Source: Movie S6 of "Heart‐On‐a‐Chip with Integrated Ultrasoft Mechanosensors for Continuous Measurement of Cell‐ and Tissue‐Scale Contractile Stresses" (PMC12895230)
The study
The authors build small engineered heart tissues from neonatal rat ventricular heart cells (mainly cardiomyocytes, with some non-cardiomyocytes remaining) in a fibrin/Geltrex gel, held between two flexible PDMS pillars in a chip. They vary the fibrin concentration (2.5, 5 or 10 mg/mL fibrinogen: F2.5, F5, F10) and measure tissue structure, contraction, calcium handling and local mechanical stress.

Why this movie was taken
It is part of the comparison of calcium handling between gel compositions. It shows an F10 tissue (10 mg/mL) on day 7 of culture, with no drug treatment described. Cells are loaded with the calcium indicator Fluo-4 AM (green, brighter when intracellular calcium rises). Single panel, fluorescence microscope with a GFP filter. The methods give a recording rate of 50 frames per second; no clock is printed, and whether the file keeps that rate is not stated. Scale bar 250 µm.

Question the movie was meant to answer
Does intracellular calcium change over time in the F10 tissue, and if so, how are the changes distributed in space and time?

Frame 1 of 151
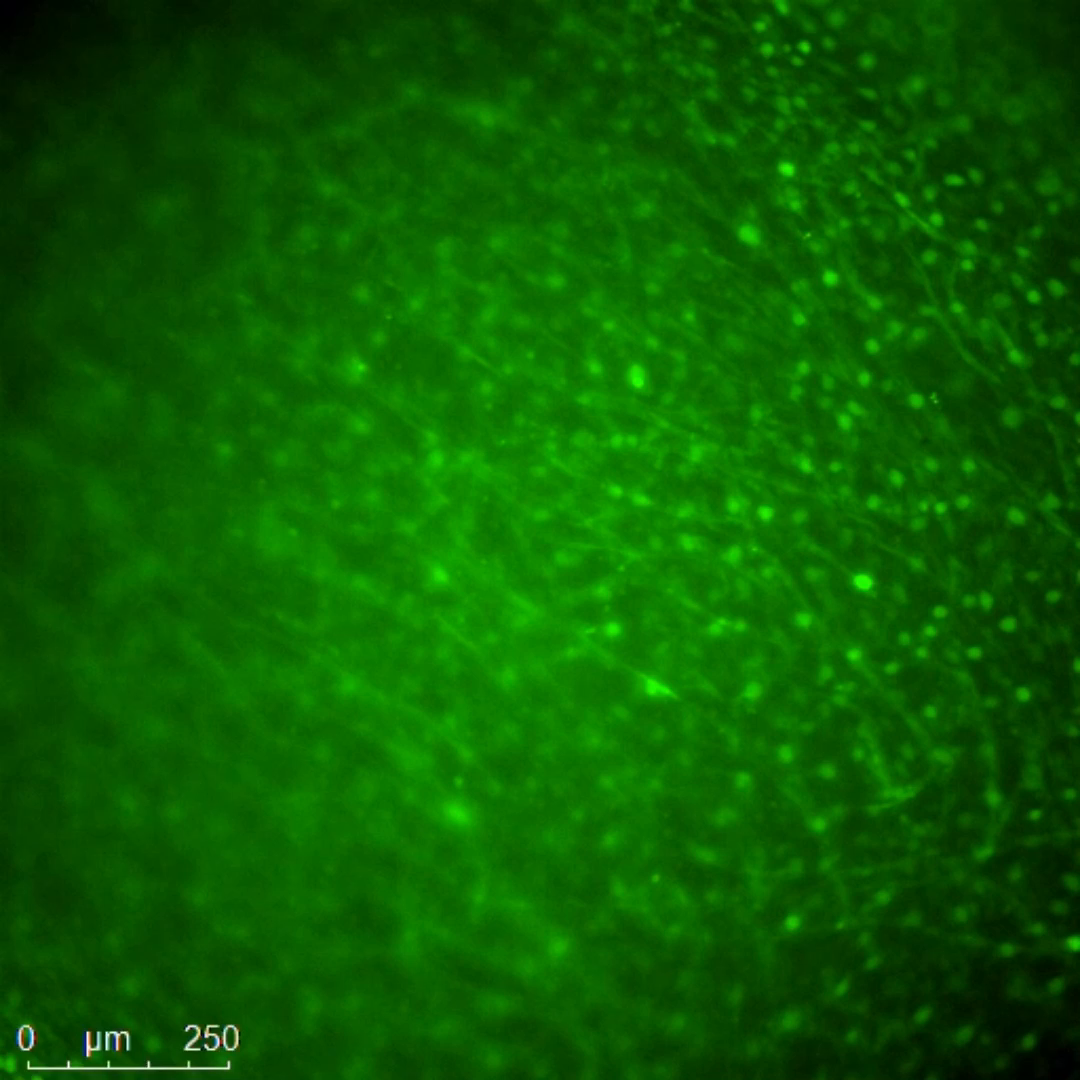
This engineered heart tissue is a fibrin/Geltrex gel populated by neonatal rat cardiomyocytes and some remaining non-cardiomyocytes, which pull together against two flexible pillars. In beating cardiomyocytes generally, an action potential opens L-type calcium channels, and the entering calcium triggers further release from the sarcoplasmic reticulum through ryanodine receptors, which are still maturing in neonatal cells. Calcium binds troponin C and permits contraction; SERCA and the sodium-calcium exchanger then clear it. Gap junctions pass excitation between neighbours, so a well-coupled tissue should flash almost as one, while poor coupling should give scattered or delayed flashes. Fluo-4 tests which applies in this dense gel at day 7.

The tissue now holds two visible cell forms. Long, thin cells or processes run roughly parallel, mostly obliquely, suggesting alignment along tension, whereas many compact, rounded cells lie separately toward one flank. These may be cells that have not spread in the dense fibrin, non-cardiomyocytes or injured cells; Fluo-4 cannot identify them. The diffuse signal elsewhere probably comes from cells stacked above and below focus. A few cells stand out strongly, but dye loading alone could explain that, so one frame cannot show whether the tissue is resting or mid-transient.

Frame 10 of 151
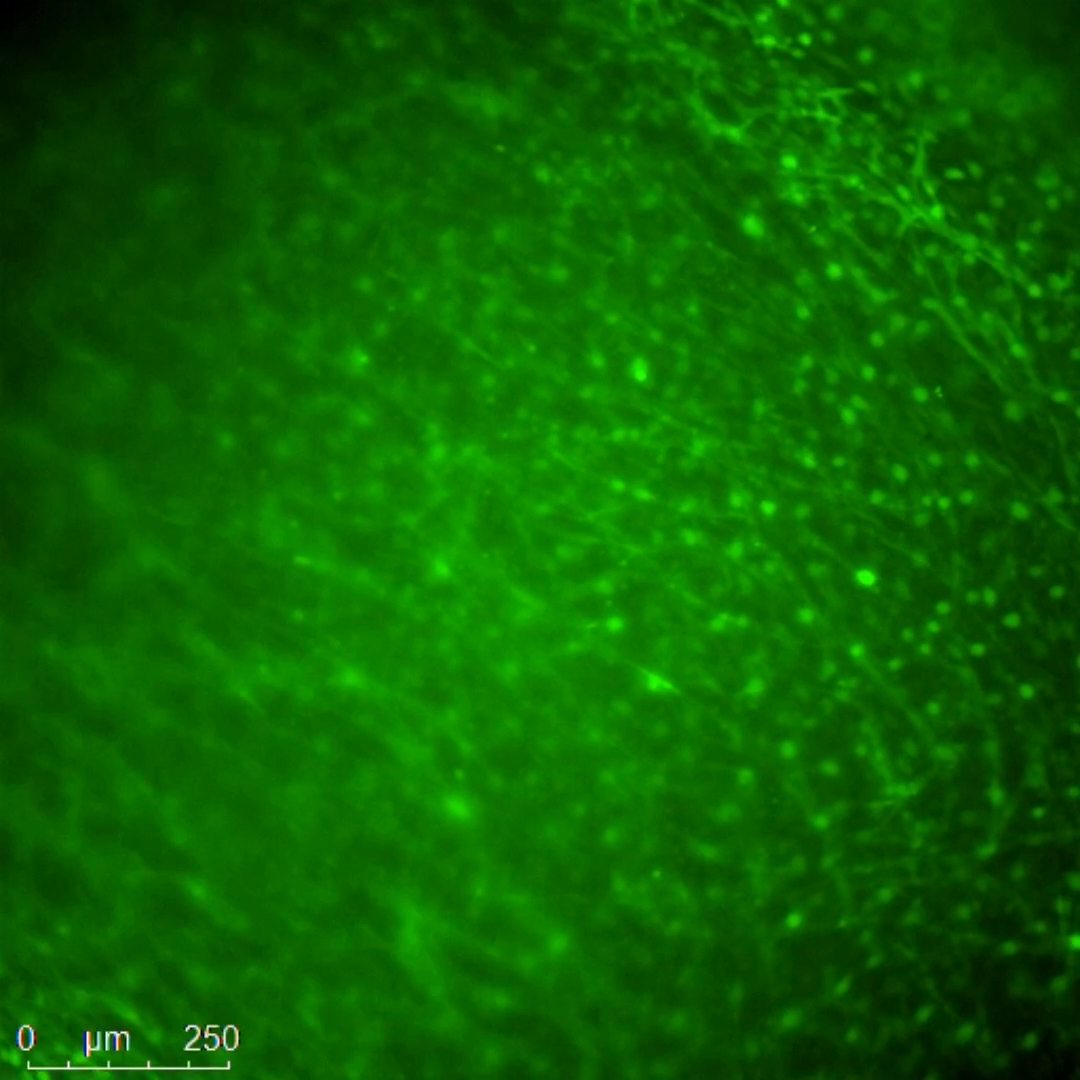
A group of elongated, branching cells along the flank with the rounded cells has fired a calcium transient. These cells were barely visible through frame 7, but by frame 9 their connected strands stand out in Fluo-4. If playback keeps 50 frames per second, that rise takes at most about 40 ms, fitting action-potential-triggered calcium release in coupled cardiomyocytes better than a slow calcium wave. By frame 10, aligned strands on the opposite flank have brightened too, while the tissue between changes little. Excitation may have travelled through deeper, blurred layers, or the two groups may fire separately; this interval cannot decide.

Nearby cells shift slightly together toward the first active strands, most strongly close to them, so calcium is probably already driving contraction. Most rounded cells move without brightening, apparently carried passively, which supports their being unspread, non-excitable or injured. Frame 1 can now be read as rest for the strands that fired.

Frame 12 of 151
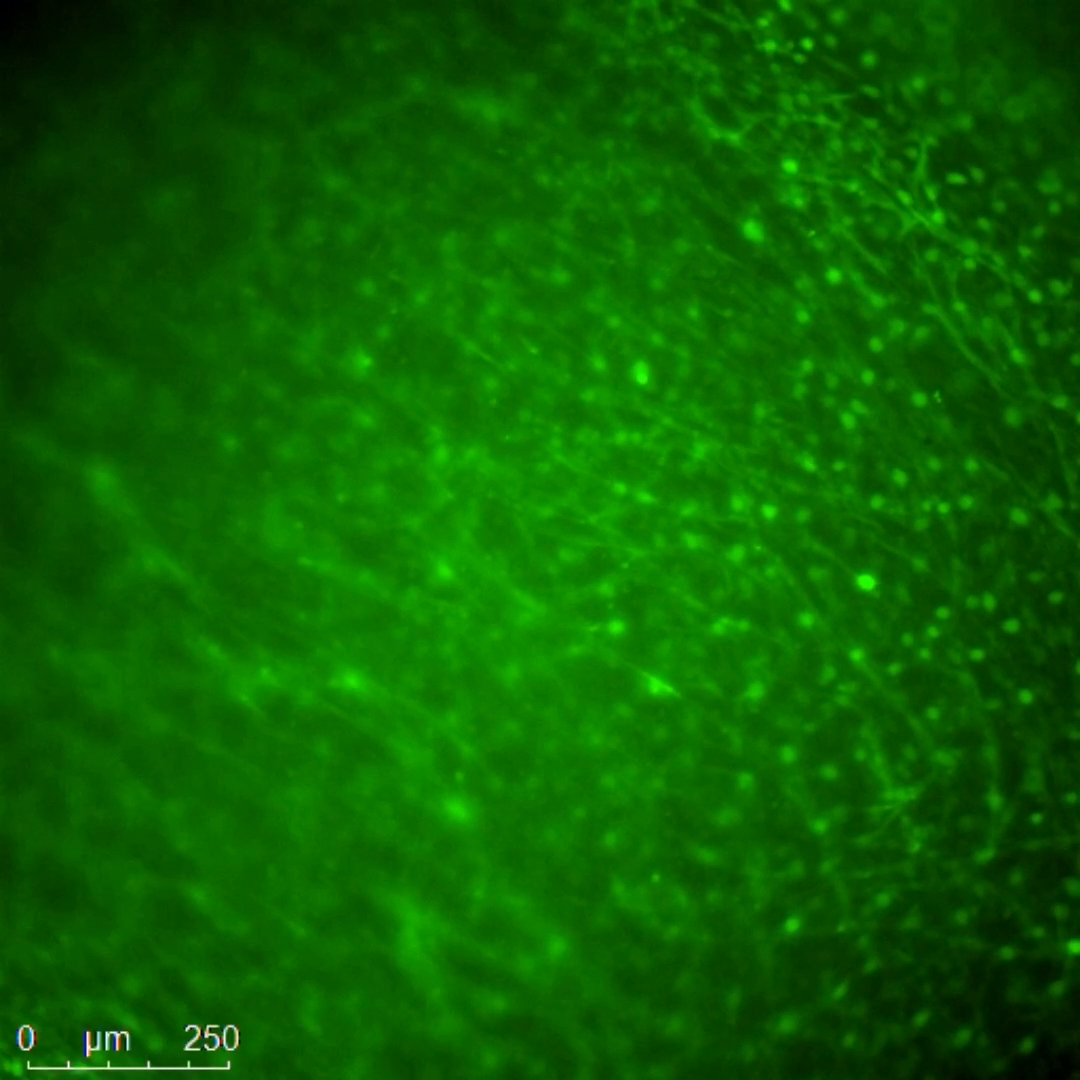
The cardiomyocytes on the opposite flank are now in their own calcium transient while the first group is already clearing calcium. A chain of aligned strands there, faint in frame 10, stands out in Fluo-4 by frame 11 and holds in frame 12; by then the flank that fired first has lost about half of its rise. The two groups are therefore out of step. They lie roughly 1 mm apart and the second follows by about two frames. If one impulse linked them at 50 frames per second, it travelled only about 2–3 cm/s, slow beside the 13–22 cm/s measured in paced fibrin sheets of the same cell type (PMC7239907) and suggestive of sparse gap-junction paths or a detour. Separate pacemaking remains possible.

Cells near the first group and in the middle now shift back by about 4 µm, away from the first strands, while those on the newly active flank are still displaced by about 9 µm. This is probably recoil as the first strands relax. The rounded cells still move passively, without a clear transient.

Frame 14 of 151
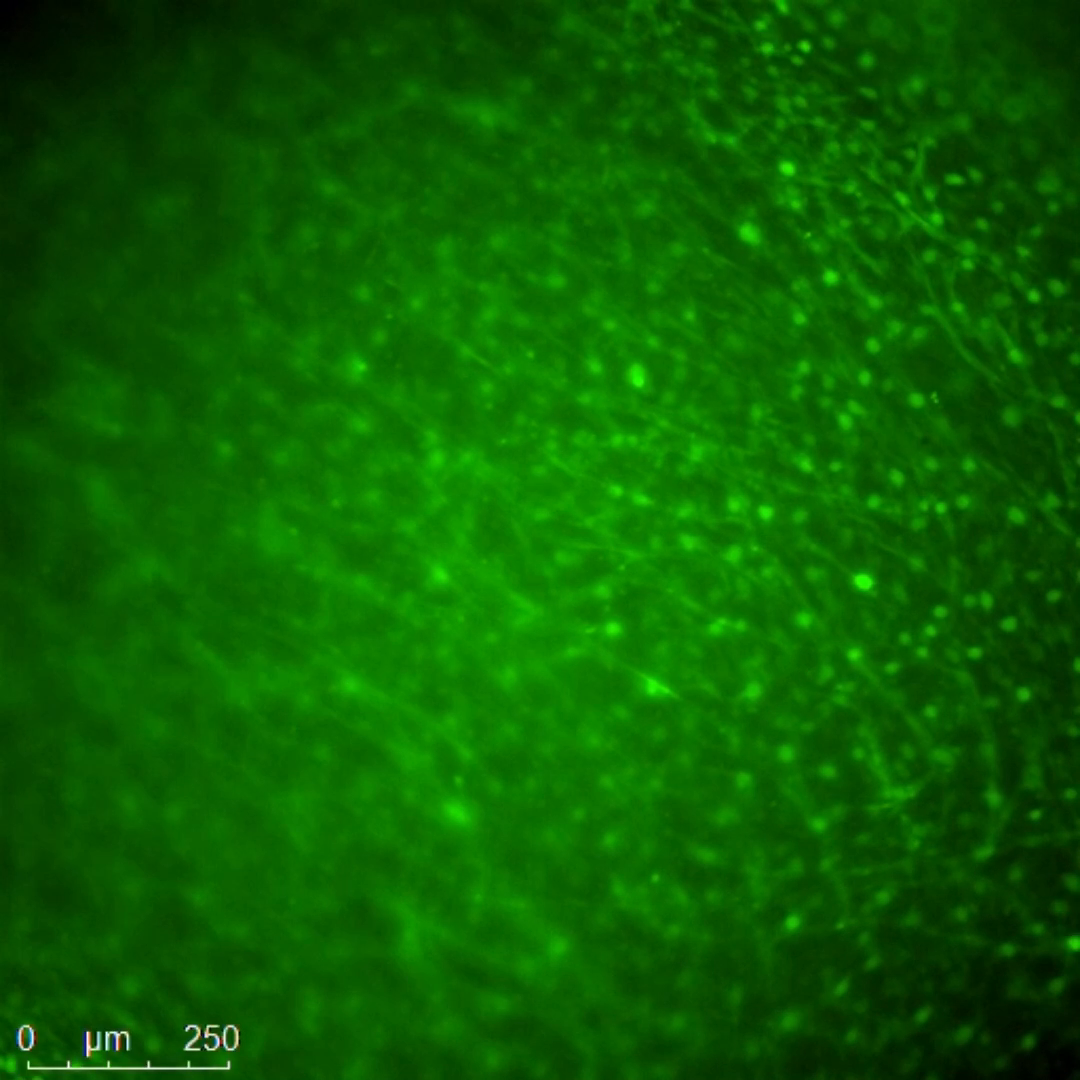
The tissue is returning to rest while both flanks lose calcium together. The later-firing flank's chain of strands stands out in Fluo-4 at frame 12 and is largely blurred into its surroundings by frame 14, whereas the first group's branching strands stay sharp. That difference is mostly one of focus: averaged over each flank, only about a fifth to a third of the rise is left on either. SERCA and the sodium-calcium exchanger probably account for the drop, but at 50 frames per second most of a transient would be gone about 0.1 s after its peak, quick for neonatal cardiomyocytes, so the file may have dropped frames.

Cells in the middle shift about 6 µm toward the later-firing flank, and those on that flank about 8 µm, and by frame 14 all lie within 1–2 µm of where they were at frame 1. The movement is therefore recoil to rest rather than a new pull, and contraction ends while some calcium signal remains. The rounded cells again travel without a clear transient.

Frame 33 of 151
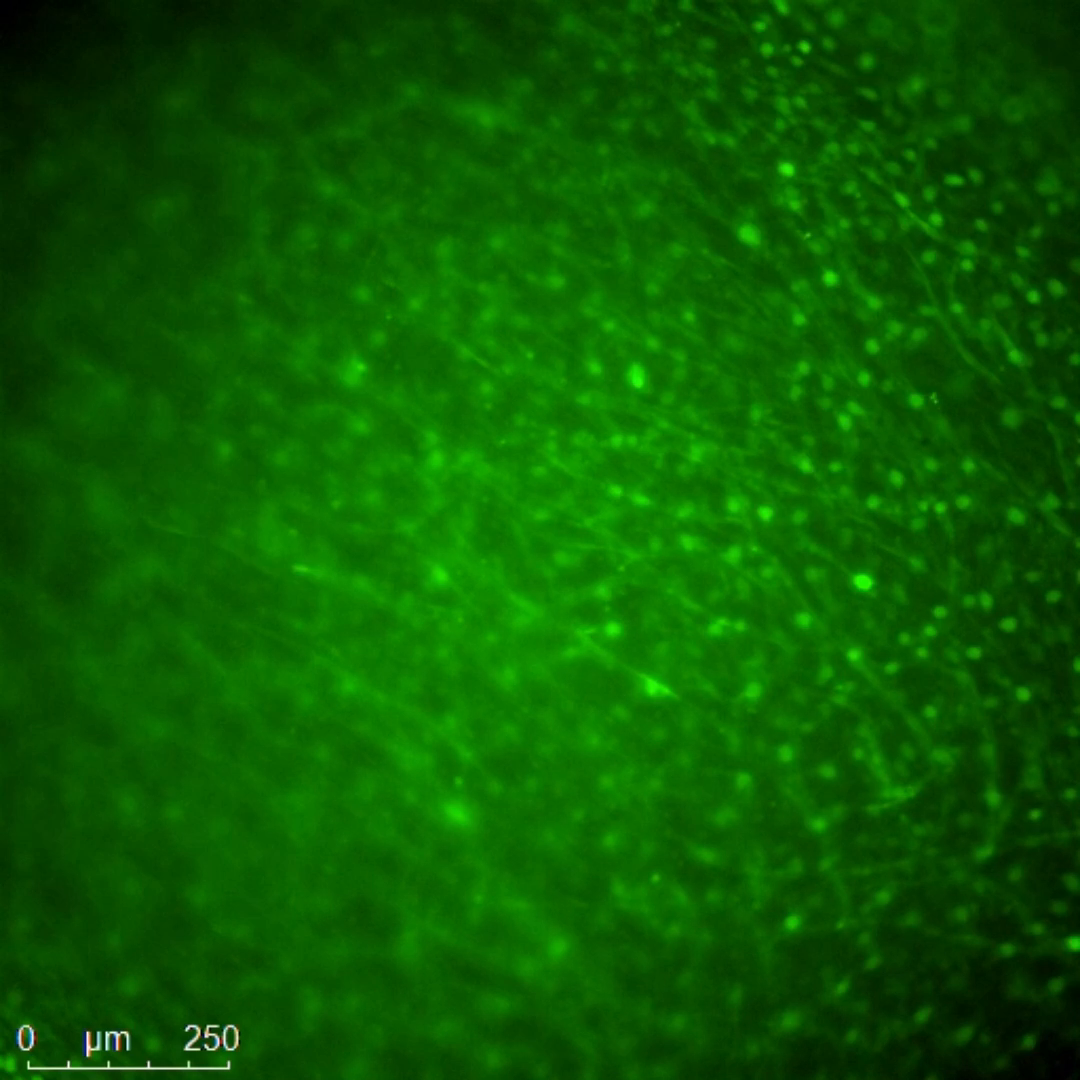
The cardiomyocytes of both flanks finish clearing calcium in a tissue that is mechanically at rest. The first group's branching strands still stand out in Fluo-4 at frame 17, but about four-fifths of their rise has gone by frame 15, and the remainder tails off over the next ten frames or so, leaving faint traces by frame 33. That decline is much slower than the rise, as expected when SERCA and the sodium-calcium exchanger must pump calcium out after a rapid release. The rounded cells stay nearly constant.

Cells hold position to within about 1 µm from frame 15 to frame 33, so small isolated changes can be trusted. A thin aligned cell between the middle and the later-firing flank fires by itself: it brightens within one frame at frame 23, fades over about eight frames, and fires again at frame 33. A few other small cells in the middle brighten separately, one near frame 21. Since neighbours neither move nor brighten, these are local calcium transients rather than cells coming into focus. They suggest cardiomyocytes that fire outside the main beat, either through their own pacemaking or through spontaneous sarcoplasmic reticulum release.

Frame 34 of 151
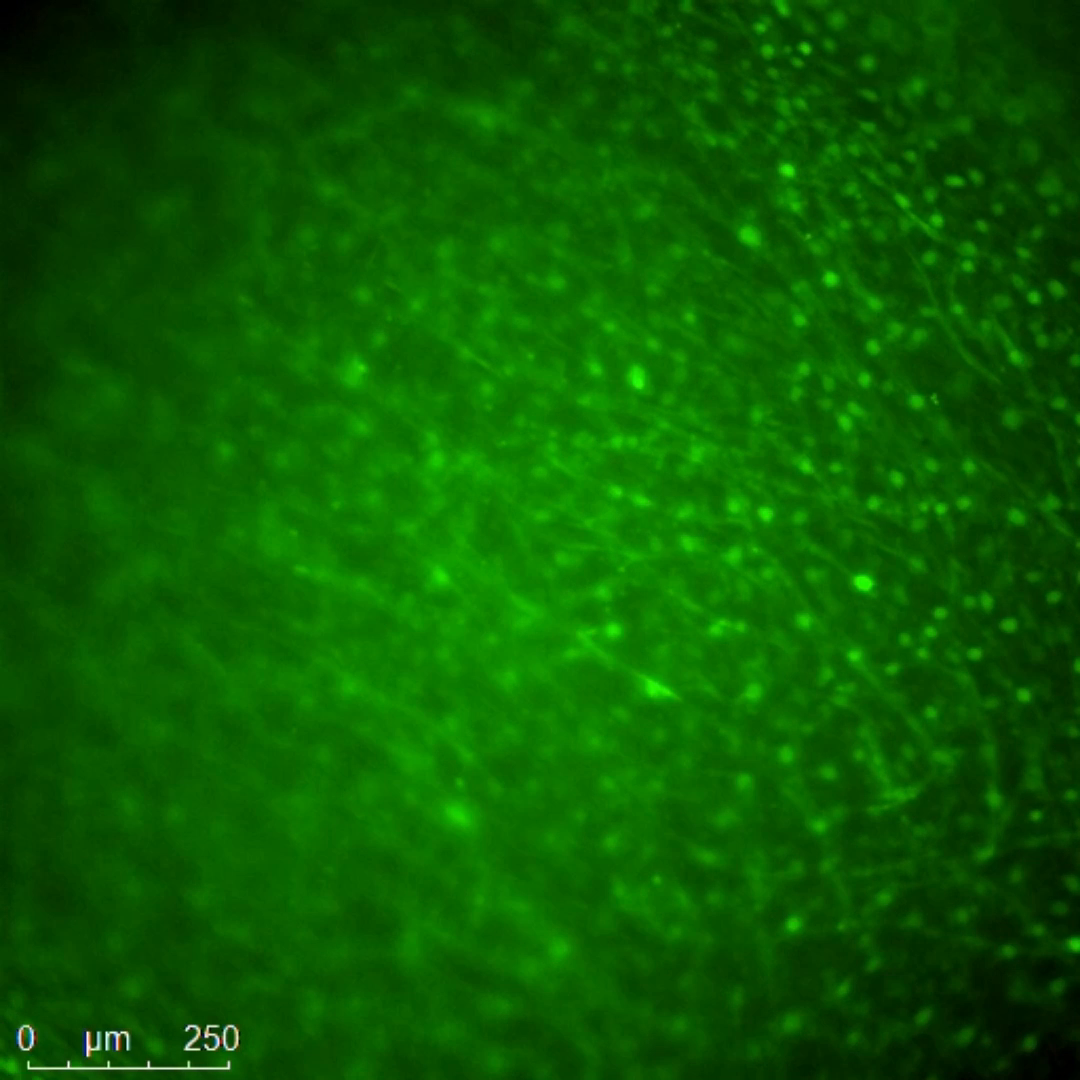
The tissue is just starting to move again, at the very beginning of its next beat. Cells everywhere, rounded ones included, shift together by only 1–2 µm along the direction of the aligned strands. The later-firing flank's average Fluo-4 signal has risen only slightly and no strand there has visibly lit, while the first group's branching strands stay faint. Force has therefore probably begun in cardiomyocytes that are deeper or out of view, or whose calcium rise is still too small to see here.

The thin cell that fired alone at frame 33 dims while its neighbours hardly change. It faded from a sharp peak after frame 23 too, so the dimming is mainly the end of its own transient. The fall is somewhat quicker this time, so movement out of focus may add to it. Its firing was not the start of a beat on its flank, because the strands around it did not follow within this frame.

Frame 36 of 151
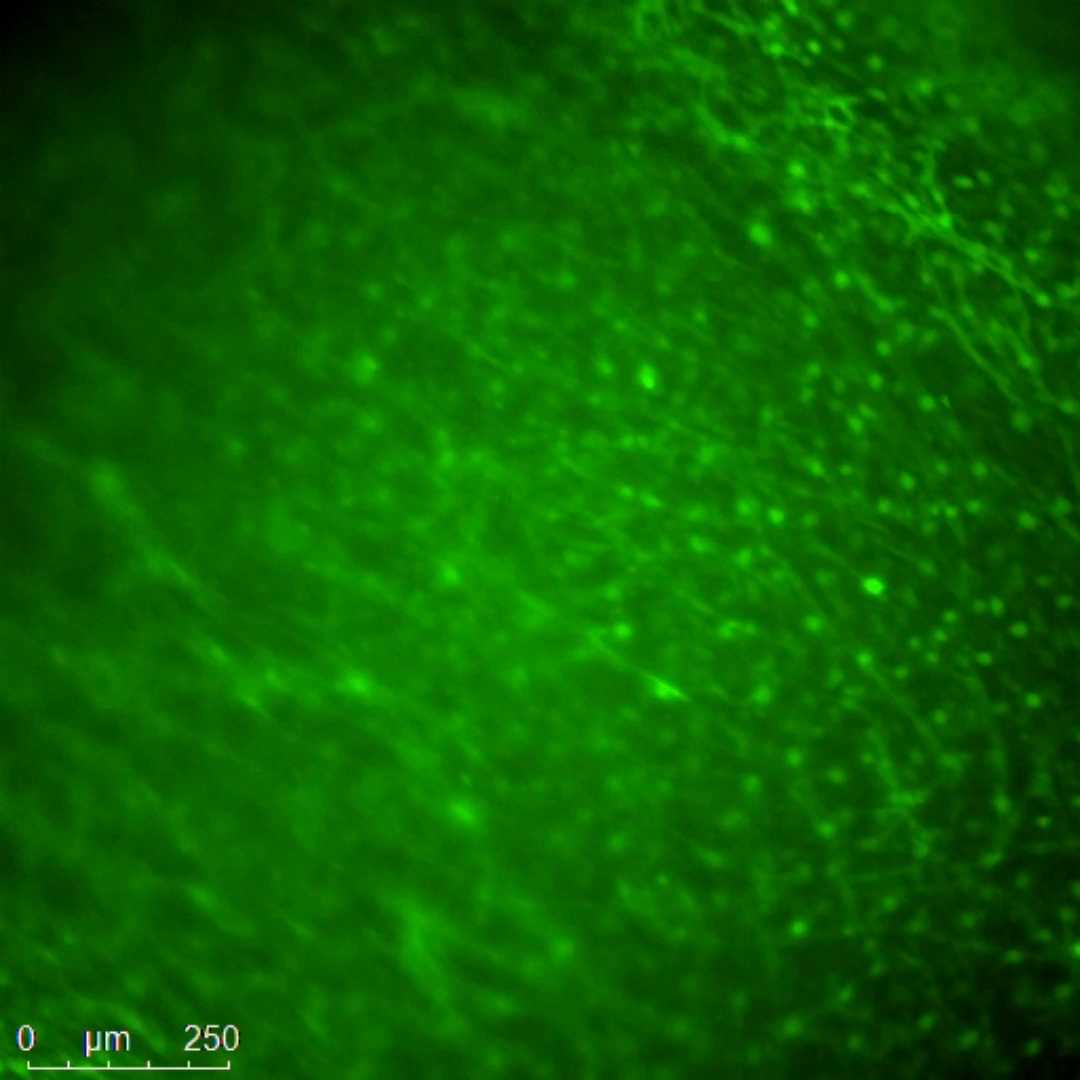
The tissue has begun a second beat, and this time the opposite flank is slightly ahead. Its diffuse patches reach nearly their full Fluo-4 rise by frame 35, when the first group has made only about a quarter of its own; the first group's branching strands and the opposite flank's aligned strands stand out by frame 36. The far end of the rounded-cell flank rises with the leaders. The first group last fired about 28 frames ago, which at 50 frames per second suggests roughly two beats per second. The same strands taking part again supports a repeating, action-potential-driven cycle. The change of leader argues against one impulse always crossing from the first group; a shared source out of view, or competing pacemakers, would fit.

Cells across the whole view shift about 10 µm along the aligned strands and toward the rounded-cell flank, mostly by frame 35. This starts before the first group's calcium is strong, but together with the rise on the opposite flank, so cardiomyocytes there or beyond the view are probably pulling. Frame 34's movement was thus early contraction. The rounded cells again move without brightening.

